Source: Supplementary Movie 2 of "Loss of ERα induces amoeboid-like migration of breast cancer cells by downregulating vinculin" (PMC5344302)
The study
The authors ask how oestrogen receptor alpha (ERα) and the focal-adhesion protein vinculin affect the shape and movement of human breast cancer cells. They compare control MCF-7 cells, MCF-7 cells with ERα deleted by CRISPR/Cas9, and deleted cells treated with GM6001, a matrix metalloproteinase inhibitor.

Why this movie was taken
It is one of a set of example movies used to sort cells into classes of edge behaviour, mainly by the size of protrusions (below 2 µm or not) and their lifetime (below 2 min or not). MCF-7 cells are embedded in Matrigel, with a serum-containing chemoattractant to the right of the observation point. Which of the three populations this cell belongs to is not stated. Imaging is label-free phase holography (HoloMonitor M4, 40x objective), single panel, greyscale; there is no fluorescent marker, and brightness generally reflects optical thickness. The methods give one image every 2 min, over 4 h of recording, with playback at 15 frames per second; no clock is printed. Scale bar 35.5 µm in total, with ticks about 8.9 µm apart.

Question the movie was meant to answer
How do the outline and any protrusions of a single MCF-7 cell in a 3D matrix behave over time?

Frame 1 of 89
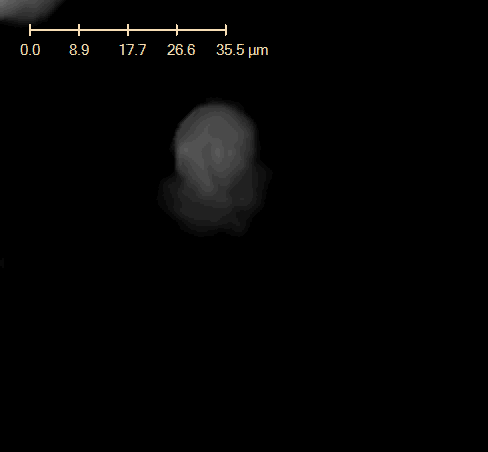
A single MCF-7 breast cancer cell sits in Matrigel, a laminin- and collagen IV-rich gel, and its outline reflects a contest at the cortex. Actin polymerisation pushes membrane outward, or cortical tension drives pressure-filled blebs. Myosin II contraction pulls the edge back, and integrin adhesions decide whether an extension holds. Vinculin links talin in those adhesions to actin, so it helps stabilise a protrusion under load. ERα, in other work, helps keep MCF-7 cells epithelial and weakly motile. Protrusion size and lifetime therefore serve as a readout of this balance, while serum on one side offers a direction to move in. This cell could be control, ERα-deleted or GM6001-treated.

The cell already looks asymmetric. A rounded, optically thick body about 15 µm wide, probably holding the nucleus and most of the cytoplasm, joins a much thinner, scalloped apron about 20 µm across that reaches some 8–10 µm beyond it. The apron is probably a broad lamella-like extension, although merged blebs or material at another depth could look similar. It lies mostly to one side of the body, roughly perpendicular to the serum direction, so the cell shows no clear orientation toward serum yet. One frame cannot show whether the apron is growing, retracting or stable.

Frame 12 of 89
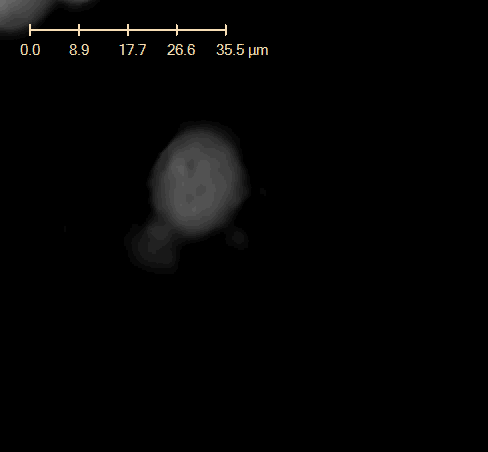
The cell gives up its broad apron for smaller, rounder protrusions that switch sides, so extension continues without a fixed front. The apron first spreads and breaks into ragged lobes, persisting over several images, then collapses quickly. A lobe about 8 µm long swells on the serum-facing side, but is gone by this frame. Another, about 9 µm across, now extends from the lower flank, away from serum. These protrusions exceed 2 µm, and the apron and serum-side lobe outlast 2 min.

As the apron withdraws, the body broadens to about 17 µm, suggesting that myosin-driven contraction returns cytoplasm to it. The ragged apron fits an actin-driven lamella under weak or uneven adhesion; the smooth lobes look more like large, pressure-driven blebs, though their actin is unseen. The body has shifted several micrometres toward the former apron, but the neighbouring cell shifts too, so part may be field drift. Serum has not oriented the cell.

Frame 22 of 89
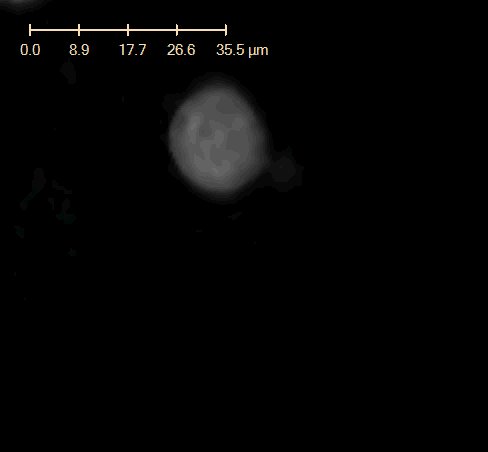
The cell keeps moving its protrusive activity around the cortex without settling on a front. The far-side lobe first broadens into a thin, ragged apron about 15 µm wide, which breaks up into small remnants as a lobe of roughly 6–8 µm appears on the adjoining flank. Protrusion then shifts to the serum-facing side and persists over several images, but thins as the body regains a compact, optically thicker form, about 18 by 20 µm. Cytoplasm probably drains back into the body under myosin contraction, while weakened cortex or fresh actin assembly opens a neighbouring site. The lobe may travel around the edge, as in circus blebbing, or successive lobes may replace one another.

The round lobe spread into an apron, so my earlier lamella-versus-bleb distinction was too sharp. The body drifts a few micrometres serumward late on, while the partly visible neighbour shows no matching shift; that hints at real movement, but one brief serum-side lobe does not establish chemotaxis.

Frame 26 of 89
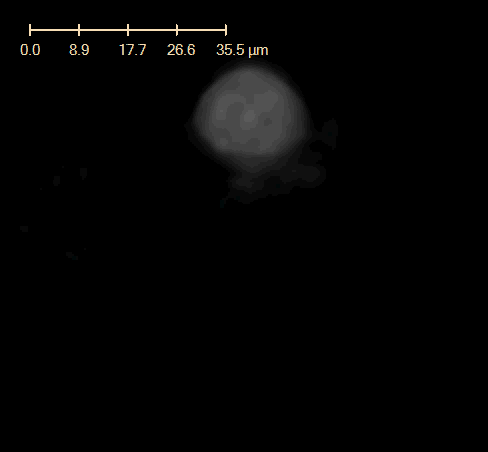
The cell reopens its serum-side lobe and spreads it sideways into a broad, thin apron. Far from being a fading remnant, as my last note implied, the lobe enlarges over two images, and its base widens along the adjoining flank to roughly 17 µm. The apron then shifts around that flank, breaking into ragged patches with only a faint remnant left toward serum. This continuous widening favours a protrusion travelling along the cortex over unrelated lobes replacing one another. It exceeds 2 µm and outlasts 2 min.

The body flattens against the apron, widening to about 21 µm while shortening to 16–17 µm, and becomes optically thinner. Cytoplasm probably enters the apron, or the body relaxes or turns. The body shifts about 7–8 µm, serumward and away from the lower flank, so the apron ends up partly behind it rather than leading. The neighbour also leaves view, so field drift may contribute; this is not evidence of chemotaxis.

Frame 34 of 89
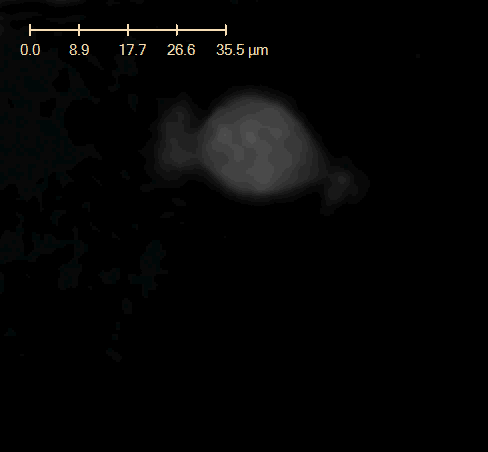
The cell now keeps protrusions on two roughly opposite sides, so it becomes bipolar rather than choosing a front. A broad apron opens away from serum within a single image, while remnants of the lower-flank apron still remain and then vanish. It therefore looks like a new site, weakening my earlier view of one protrusion travelling around the cortex. This apron breaks into lobes, shrinks to a rounded one, then thickens and spreads again to about 9 by 16 µm, as if cytoplasm were refilling it.

Meanwhile the serum-side remnant grows into a lobe, thins to a stalk, and ends as a knob on a narrow neck. Both protrusions exceed 2 µm and last well beyond 2 min. Adhesion to the matrix may hold the neck while myosin pulls back, but a bleb constricted at its base could look similar.

The body tapers toward the neck and shifts about 6 µm toward the lower flank, undoing much of its earlier shift away from it; field drift remains possible.

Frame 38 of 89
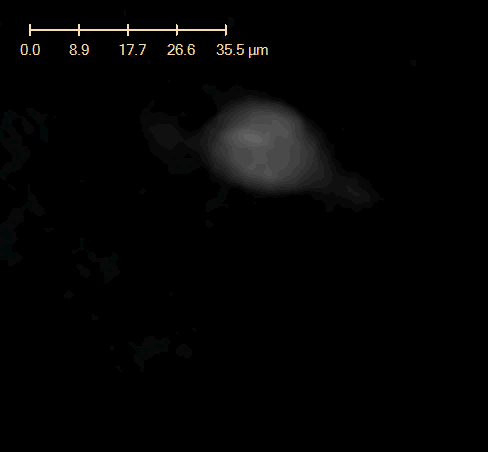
The cell is losing its bipolar balance: the serum-side protrusion gains cytoplasm while the opposite apron empties. The serum-side knob broadens and its narrow neck refills, then the whole extension narrows into a tapered process about 10 µm long, continuous with the body. The knob had therefore not pinched off, and the lasting, tapered shape leans toward an actin-supported, possibly adherent protrusion, though neither actin nor adhesions are visible.

The far-side apron splits into prongs and fades to a faint patch, yet reaches about as far from the body as before. It probably thins in place as its cytoplasm drains, rather than being hauled in whole. Both protrusions vanish for one image as the body turns dim and grainy, then return; that is probably a focus or reconstruction lapse, not retraction.

The body becomes optically thicker and slightly more compact, consistent with returning cytoplasm or contraction. It shifts only 1–2 µm serumward, so this asymmetry has not yet become clear migration.

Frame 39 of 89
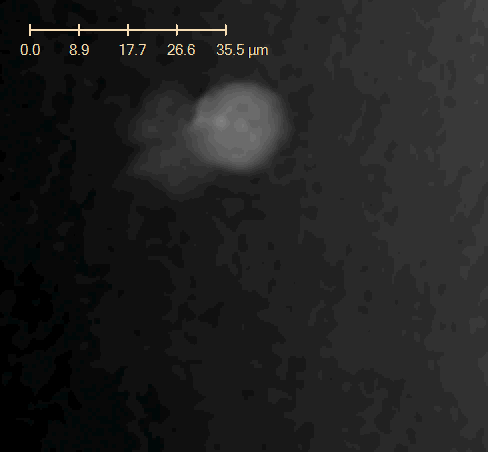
The cell reverses its polarity within one image: the serum-side process is lost, while a broad two-lobed apron stands on the opposite side. The body rounds from a tapered 21 by 17 µm to about 17 µm across, and the loss of that taper as well as the thin tip argues for real retraction. Release of a weak attachment followed by myosin-driven recoil would fit, as would rapid draining of an unanchored extension. Either way, this process was not stably anchored, weakening my earlier lean toward an adherent protrusion.

The far-side apron now reaches about 12 µm and spans roughly 20 µm, so cytoplasm has probably refilled it. However, the raised, uneven phase background can reveal thin regions previously clipped to black, so my earlier "emptying" may be overstated.

The body shifts about 5–6 µm away from serum and the lower flank. Field drift or a recording gap could exaggerate both distance and speed; serum still sets no lasting front.

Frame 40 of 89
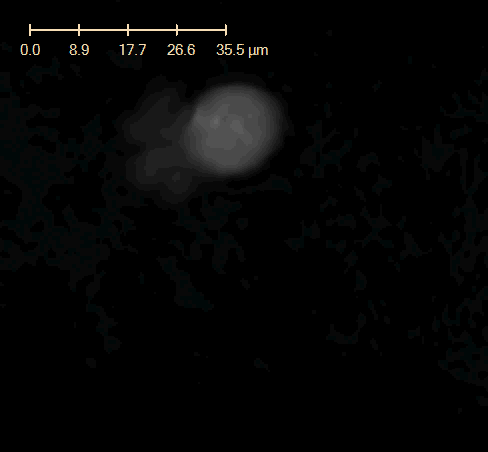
The cell holds the polarity it has just adopted: the body stays round, about 17 µm across, while the two-lobed apron persists away from serum. The phase background has fallen back to near black, yet the apron still reaches about 12 µm from the body and spans 20–22 µm. It therefore contains real cytoplasm, which supports refilling and eases my earlier worry that the raised background had merely revealed it. The serum-facing edge also stays smooth, so the process there was probably withdrawn rather than hidden.

Both lobes keep their places, with an apparent outward gain of no more than 1–2 µm, close to the uncertainty of such a faint edge. Cortical tension probably keeps the body round while weakened cortex or actin assembly supports the apron; neither is visible. The body shifts only about 1 µm, towards the apron, so the previous jump does not continue as sustained migration. Its dimming mostly follows the background and need not mean thinning.

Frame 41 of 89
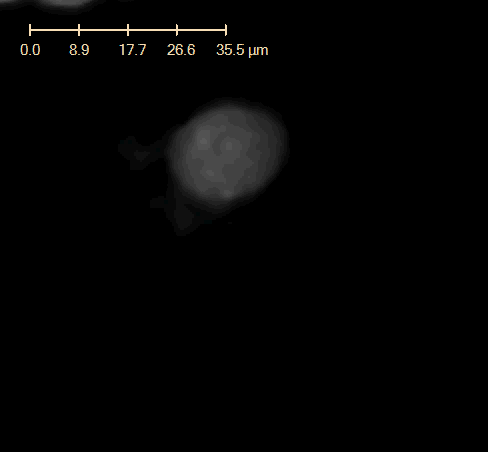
The cell empties its two-lobed apron and takes at least part of that material back into its body. Only two faint prongs remain where the lobes stood, the upper still reaching about 9 µm. The body gains roughly 15% in area, mostly as a wider, thin margin that carries its outline to about 21 µm. Its thick part hardly widens, and its edge advances only about 1 µm over the apron's base, while the serum-facing edge stays nearly in place. Cytoplasm probably flows back from the lobes as the cortex between them and the body relaxes; the dimmer, less round profile also fits flattening or turning. The background is now fully black, so thin parts of the apron may persist below the display cutoff.

The prong tips lie about as far out as the lobe tips did, again favouring thinning in place over wholesale retraction, although local anchorage is unproven.

The body shifts about 4 µm toward the lower flank, but the prongs move similarly and a neighbour enters view from the opposite side, so much of this is probably field drift rather than migration.

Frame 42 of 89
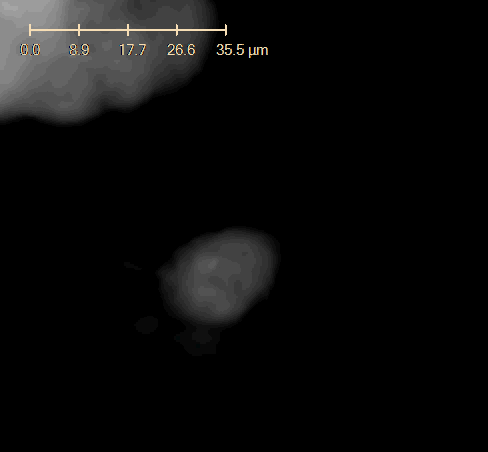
The cell keeps draining its far-side apron but probably does not migrate. The body's displacement of about 23 µm toward the lower flank is nearly matched by the neighbour, at about 21 µm, and by the apron remnants, so the field itself has shifted. The 1–2 µm left over is within measurement uncertainty. My earlier body shifts of several micrometres therefore need the same caution.

Of the upper prong, only a short nub on the body and a faint streak farther out remain; the lower prong is reduced to two dim patches. Once the field shift is removed, these remnants lie close to their previous positions, again favouring thinning in place. Thin bridges may persist below the display cutoff, so the patches need not be detached. The body stays about 22 by 17–18 µm but becomes more oblique, with a flatter serum-side lower edge, suggesting uneven cortical tension or turning.

The neighbour, now more exposed, is thick, lobed and at least 39 µm across, so it is probably a cell cluster rather than a single cell.

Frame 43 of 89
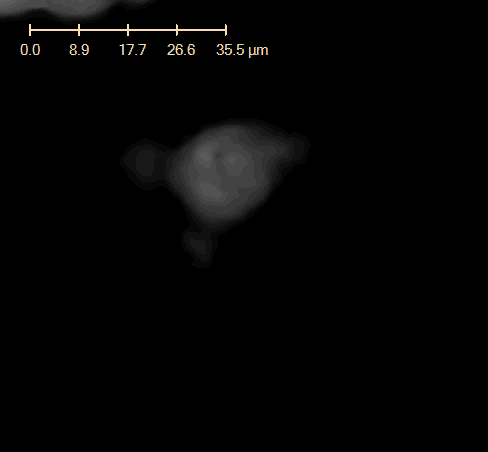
The cell becomes multipolar, reopening its serum-facing edge while refilling part of the side away from serum. A tapered extension about 7 µm long now rises from the previously smooth serum-side upper edge, within one image. Opposite it, a rounded lobe about 9 µm across, joined by a broad neck, occupies the position of the upper prong's streak once the field shift is removed. Cytoplasm has probably re-entered an existing thin extension, supporting draining in place. The outer dim patch beside it disappears, while the patch beneath the body persists as a lower-flank lobe; I may have been wrong to assign both to one prong.

The body rounds to about 19 by 18–19 µm, so contraction may be pressurising cytoplasm into several weak cortical sites, although local actin assembly could also drive the taper. The neighbour and body both move back about 19 µm, confirming that this jump is field displacement, not migration. The new serum-side taper alone does not show chemotaxis.

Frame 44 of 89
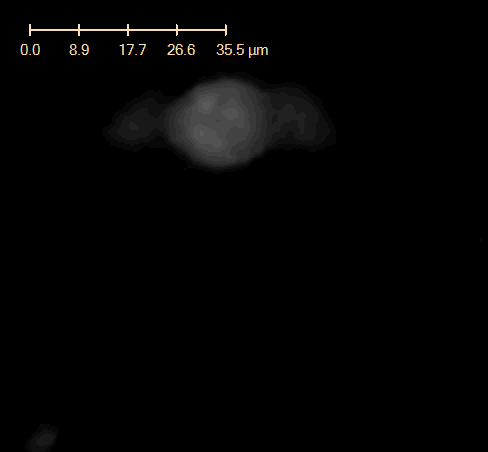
The cell settles into two opposite protrusions, losing its third. The serum-side taper fans out within one image from about 7 µm long to a thin apron reaching about 12 µm and spanning about 12 µm, its far edge swinging down towards the body's equator. The opposite lobe enlarges to about 11 µm, while the lower-flank lobe disappears and the body shortens to about 17 µm without narrowing.

Cytoplasm is probably moving from the body and closing lobe into the two thin extensions. The apron's uneven thickness and broad base fit actin-driven spreading, but a pressure-inflated bleb that later spreads could look similar. The three thicker spots inside the body keep roughly their arrangement, so whole-cell rotation is unlikely to explain the change.

The body rises about 9 µm as the neighbour leaves view and a faint object enters below, so this is probably field displacement. Serum-side growth matched by growth opposite still gives no clear front.

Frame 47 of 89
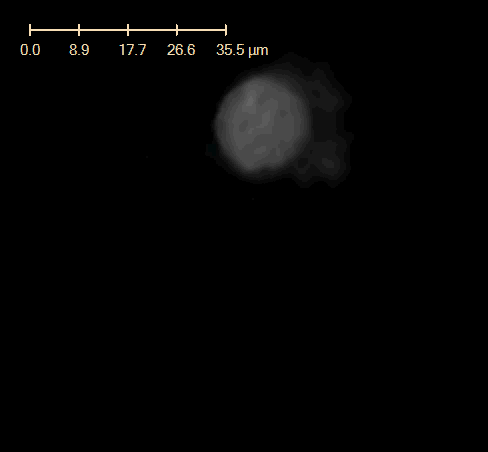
The cell breaks its two-sided balance and, for now, polarises toward serum. The opposite lobe first thins to a stalk with a small tip while the serum-side apron widens to about 16 µm. One image later the lobe is gone, the trailing edge is smooth and the apron has split into two lobes. These then join into a ragged sheet spanning about 24 µm and wrapping both serum-side flanks.

The body moves about 8 µm serumward, mostly in the step when the lobe disappears, but the apron's outer edge gains only about 3 µm. Field drift would move both equally, so the body has probably advanced into the apron's base, shortening its reach from 12 to 7–8 µm. Myosin contraction at the rear could drive cytoplasm forward while actin or adhesion holds the front, though none of these is visible.

The front I called unclear is now more convincing, but one such step does not establish chemotaxis, and no neighbour remains to measure drift.

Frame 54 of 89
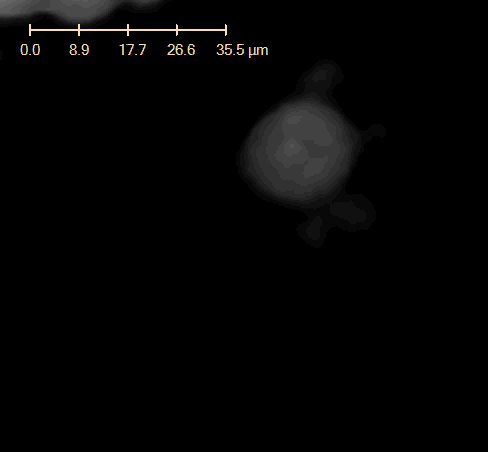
The cell breaks its serum-side sheet into three narrower protrusions while its edge away from serum stays free of large ones, so it keeps a lopsided polarity without a unified front. The sheet's middle clears first, leaving two lobes, and a third extends from the upper flank. All three sites stay in use well beyond 2 min, but empty and refill independently. The upper one fades to a faint patch and refills to about 7 µm; the serum-facing one swells, then thins to a weak prong; the lower one shrinks almost to nothing for one image, reopens at the same site, spreads to about 12 µm wide and splits.

Reused sites with fluctuating contents suggest local actin or adhesion support, with cytoplasm moving in and out under contraction, though repeated blebbing at weak cortex could look similar.

The body's outline broadens from about 17 to 21 by 19 µm and it becomes optically thinner, probably flattening. It shifts a further 7 µm serumward. The neighbouring cluster is now back in view, only 1–2 µm to serumward of where it last stood, while the cell lies about 12 µm closer to serum relative to it. The serumward advance that began with the sheet was therefore probably real movement, unless the cluster itself moved back. The downward part of the last shift is mostly field displacement. One such advance does not establish chemotaxis.

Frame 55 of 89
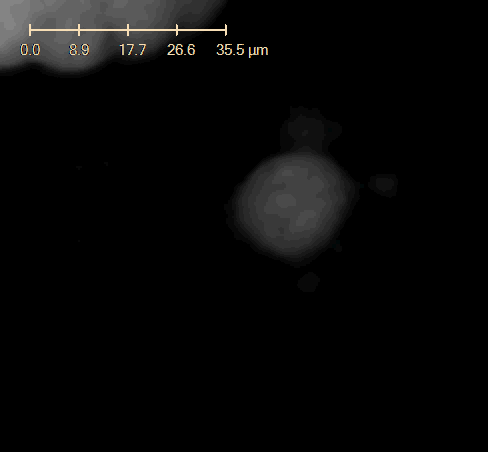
The cell shifts its protrusive volume from the lower flank to the upper one, still without a single front. The larger lower lobe empties within one image, leaving only a speck. The smaller one survives as a patch about 4 µm across, almost exactly where it stood once field displacement is removed. Meanwhile the upper lobe widens from about 8 to 11 µm, mostly away from serum, and its base broadens while its reach grows by only 1–2 µm. Cytoplasm pushed from the lower sites probably helps inflate it, although local actin assembly could also widen it.

The serum-facing prong's tip thickens to about 5 µm and lies roughly 3 µm farther out, but its neck fades. A faint speck in the gap suggests a thin bridge below the display cutoff rather than a shed fragment.

The lower lobes' different fates show that neighbouring sites drain independently. The body barely enlarges, and its roughly 10 µm displacement is nearly matched by the neighbouring cluster, so there is no convincing migration.

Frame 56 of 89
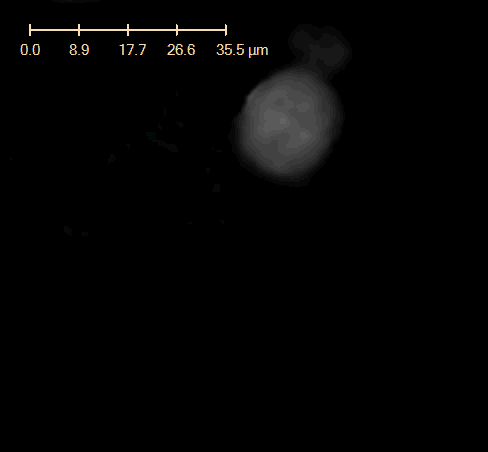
The cell concentrates its visible protrusion at a single site, keeping the upper lobe as the lower and serum-facing ones drain. The lower patch and the serum-facing prong with its tip disappear within one image, while the upper lobe stays about 11 µm wide with a reach of about 8 µm. Faint background specks remain visible, so a darker display cutoff is unlikely to explain both losses, although very thin bridges could persist.

The body narrows across the serum direction's axis to about 18 µm while lengthening slightly to 21 µm toward the lobe, and becomes optically thicker. That is consistent with cytoplasm returning under cortical contraction and with slight stretching toward the remaining protrusion. The surviving lobe becomes two-lobed and its centre shifts 2–3 µm serumward relative to the body. Uneven draining and refilling, or cortical actin turnover along its base, could cause this; a slight turn of the body could too.

The body rises about 14–15 µm, but the cluster's edge retreats by at least 12 µm, so this is mostly field displacement. The loss of the serum-facing prong again argues against a lasting front.

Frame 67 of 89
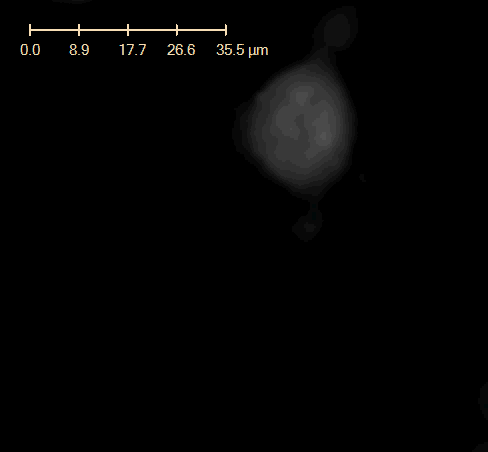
The cell shuttles its protrusions between opposite poles before ending bipolar. The upper lobe disappears as a lower-flank apron, reaching about 10 µm, and a serum-facing lobe open. The lobe then returns as those break into remnants, and the exchange repeats once more. Finally both poles hold protrusions: an upper lobe about 8 µm wide on a tapered neck, and a lower knob of about 5–6 µm on a thin stalk.

This near-alternation suggests that cortical contraction drives a limited cytoplasmic volume from one site to another, although independent local actin cycles or slight tilting of the cell could look similar. Reopening at similar sites suggests lasting cortical weakness or local adhesion, so the single-site polarity in my last note was only a brief phase.

The body grows to about 22 by 23 µm and tapers toward both poles, perhaps under tension along that axis. It shifts only about 2 µm overall, and the axis runs roughly across the serum direction, so this repeated activity produces little migration.

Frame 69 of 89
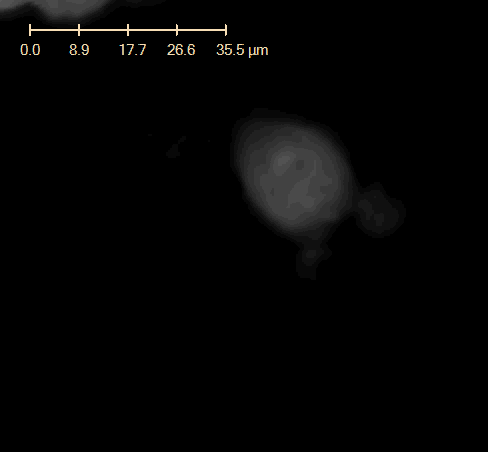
The cell moves protrusive volume from its upper pole to its serum-facing flank, ending its brief bipolar state. The upper lobe and the taper beneath it vanish within one image, while a serum-facing lobe about 7 µm wide opens. It forms close to where a faint speck lay beside the body, so cytoplasm probably refilled a thin extension or re-entered a persistent weak site, as before. One image later the lobe is 8–9 µm across but optically thinner, which suggests spreading more than further filling.

The lower knob first swells to about 8 µm on a thicker neck, then narrows and fades, so these adjacent sites do not simply take turns. My near-alternation idea is therefore too neat; contraction probably feeds several sites at once, though local actin could drive each.

The body lengthens obliquely to about 25 by 19–20 µm, through uneven tension or turning. It shifts about 8 µm toward the lower flank, not serumward, and the neighbour enters view, so part is field displacement rather than migration.

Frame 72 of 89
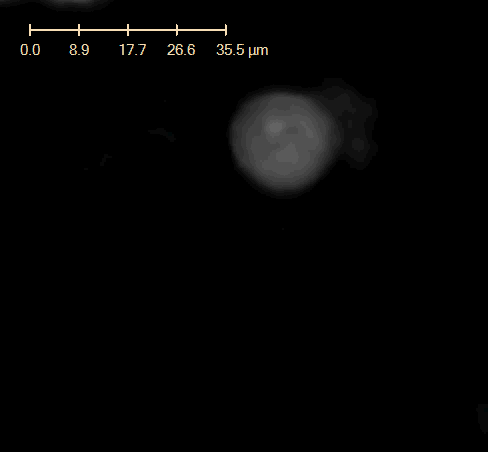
The cell gathers its visible protrusion onto one flank, opening a lobe on its upper serum-facing side as the older sites empty. The earlier serum-facing lobe shrinks to a nub within one image, while an optically thick, broad-based lobe about 10 µm wide appears farther up. That lobe then spreads into an uneven apron about 16 µm across, thins, and reaches only about 7 µm. Cytoplasm probably inflated it first and then drained, as in a large bleb that spreads; actin assembly could also drive the widening.

The lower extension fades to a speck, briefly returns as a thin stalk, and disappears. The body's lower pole then pulls in about 4–5 µm, rounding the body from 22 by 18 to about 19 µm and thickening it, consistent with myosin contraction. Its internal spots keep their arrangement, arguing against marked turning.

The early upward shift matches the neighbour; the later one exceeds it, but mostly reflects pole retraction. The body makes no net serumward gain despite its serum-side apron.

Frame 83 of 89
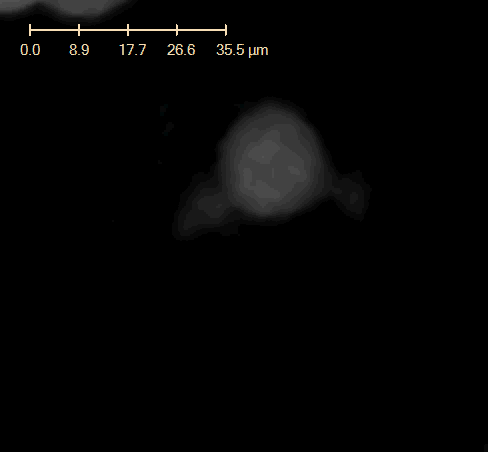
The cell alternates protrusion between its upper serum-facing flank and its lower pole, then becomes two-pronged below. The serum-side apron disappears as a lower lobe opens, then the upper site swells again and spreads rapidly into an apron reaching about 12 µm, larger than any recent one. The body narrows to about 16 µm as this fills and recovers to 18 µm once it empties, good evidence that cytoplasm moves between the two, probably driven by cortical myosin contraction.

A lower lobe then opens away from serum, thins to patches and refills at the same site to about 10 µm, while a nub on the lower serum-facing flank grows into a persistent knob on a narrow neck. The alternation I called too neat thus partly returns, though the final pair shows that sites can fill together.

The body, now about 20 by 22 µm and optically thinner, probably flattens. It shifts 3–4 µm down and slightly away from serum, partly with the neighbour, so even the large serum-side apron produces no serumward advance.

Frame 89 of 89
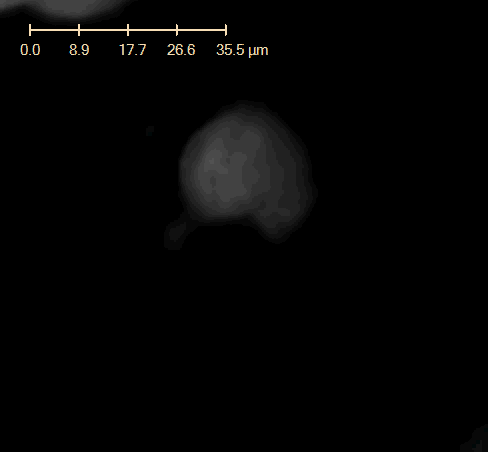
The cell redistributes cytoplasm once more and ends broadened toward serum while its body moves the other way. The lower lobe first drains to a thin stalk, while the serum-side knob fades, then refills to about 9 µm. A new lobe grows over several images on the flank away from serum to about 9 µm, leaving three protrusions briefly present together. The serum-side knob then drains and the body narrows obliquely; one image later the new lobe is gone and a thin, broad-based bulge swells the serum-facing flank, with a small knob back at the lower site. This fits myosin-driven pressure refilling weak or persistent cortical sites, though local actin assembly could contribute.

The thick part of the body shifts about 7–8 µm away from serum, and the neighbour accounts for only about 2 µm. Most of the real part comes in the step when the far-side lobe is largest, so the body may have moved into that side. Relative to the neighbour, the cell has now lost the roughly 12 µm it gained toward serum around mid-movie.

Across the movie, the cell repeatedly makes protrusions larger than 2 µm, many outlasting 2 min, and makes one serumward excursion that it later reverses, so there is no lasting front or convincing chemotaxis. The image interval cannot resolve shorter-lived protrusions, and this behaviour alone does not identify the cell's ERα status.

